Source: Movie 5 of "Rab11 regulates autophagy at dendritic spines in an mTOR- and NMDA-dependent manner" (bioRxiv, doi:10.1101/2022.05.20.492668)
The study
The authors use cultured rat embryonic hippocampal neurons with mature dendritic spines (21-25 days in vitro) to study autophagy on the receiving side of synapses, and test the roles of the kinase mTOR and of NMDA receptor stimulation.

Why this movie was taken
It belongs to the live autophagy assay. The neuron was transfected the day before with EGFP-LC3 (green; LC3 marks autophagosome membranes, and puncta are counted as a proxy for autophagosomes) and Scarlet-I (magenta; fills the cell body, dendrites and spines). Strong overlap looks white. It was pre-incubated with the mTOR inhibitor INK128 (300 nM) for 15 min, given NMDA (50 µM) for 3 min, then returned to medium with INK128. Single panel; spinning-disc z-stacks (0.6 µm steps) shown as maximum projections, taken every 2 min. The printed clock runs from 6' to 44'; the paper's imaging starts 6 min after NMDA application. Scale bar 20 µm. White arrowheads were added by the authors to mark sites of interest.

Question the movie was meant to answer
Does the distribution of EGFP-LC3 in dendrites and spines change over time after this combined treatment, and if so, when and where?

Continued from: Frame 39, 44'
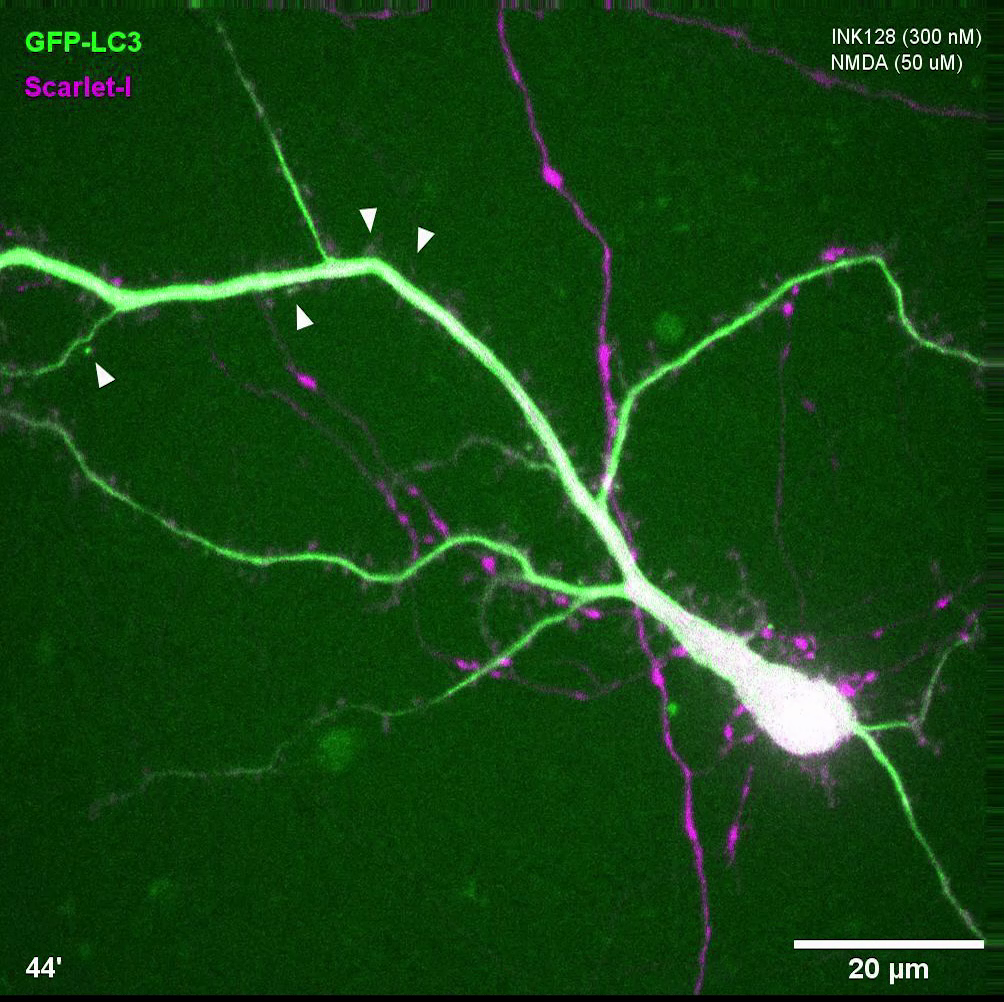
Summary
Cytosolic LC3 is lipidated onto growing autophagosome membranes, so a diffuse signal becomes puncta. mTORC1 normally restrains initiation and INK128 should release that brake, while NMDA receptors admit calcium at synapses. At 6 minutes after NMDA, this neuron kept LC3 smooth along its shafts, and the arrowed spines held mainly Scarlet-I. LC3 then concentrated at a few spines at different times. In the distal spine of the arrowed pair on the outer side of the main dendrite's bend, a faint spot appeared by 10–12 minutes, was brightest at 18 and lost its compact form by 26. At the arrowed site farthest from the cell body, a spot appeared at 18, was compact by 26, and persisted and brightened to 44, which best fits a forming or completed autophagosome held in a spine. A third arrowed site, beneath the main dendrite, gained a weaker spot from 34–36 that lasted to 44, as did an unmarked spine beside a small side branch from 36. The fourth arrowed site showed only a brief rise of LC3 and Scarlet-I together. Shafts stayed unbeaded, arguing against gross excitotoxic injury. The visible response was sparse, local and staggered.

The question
Yes, locally. LC3 distribution changes at individual spines rather than along the shafts. The clearest case, farthest from the cell body, goes from no concentration at 6 minutes to a faint spot at 18 and a compact punctum from 26 to 44. A weaker, transient spot occupies the distal spine of the pair on the bend from about 10 to 24. Later candidates arise beneath the main dendrite (34–44) and beside the small side branch (36–44). Other spots near the cell body come and go, including one near a side dendrite's fork that was already bright at 6, so not every spot is a response. Bright shafts could hide small puncta. One cell without a pre-treatment frame or single-treatment controls cannot assign the change to NMDA, mTOR inhibition or their combination, or show that cargo is degraded.

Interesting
1. The clearest LC3 punctum stays within a few tenths of a micrometre, in a spine head outlined by Scarlet-I, for at least 18 minutes. The spine may retain or tether its autophagosome. I am fairly sure of the retention, less sure of its identity. Lipidation-deficient LC3 (G120A) would test for an aggregate, and a postsynaptic marker plus faster imaging would test location and tethering.

2. Marked spines differ in both onset and persistence: one holds LC3 for only about 14 minutes and loses it while its Scarlet-I remains, another keeps it to the end. The short-lived spot may be an abandoned membrane, one that left the spine, or one lost from focus; confidence is moderate to low. Faster imaging with an initiation marker such as ATG13 and a lysosome marker would separate these.

3. The axon-like process beside the cell body alternately extends, sprouts sideways and draws back by 1–2 µm around a fine filament visible from the start, with no lasting net advance. Growth cone-like remodelling seems to continue under mTOR inhibition. I am fairly sure of the movement, unsure of its identity or any drug effect. Axon markers and vehicle controls would test both.

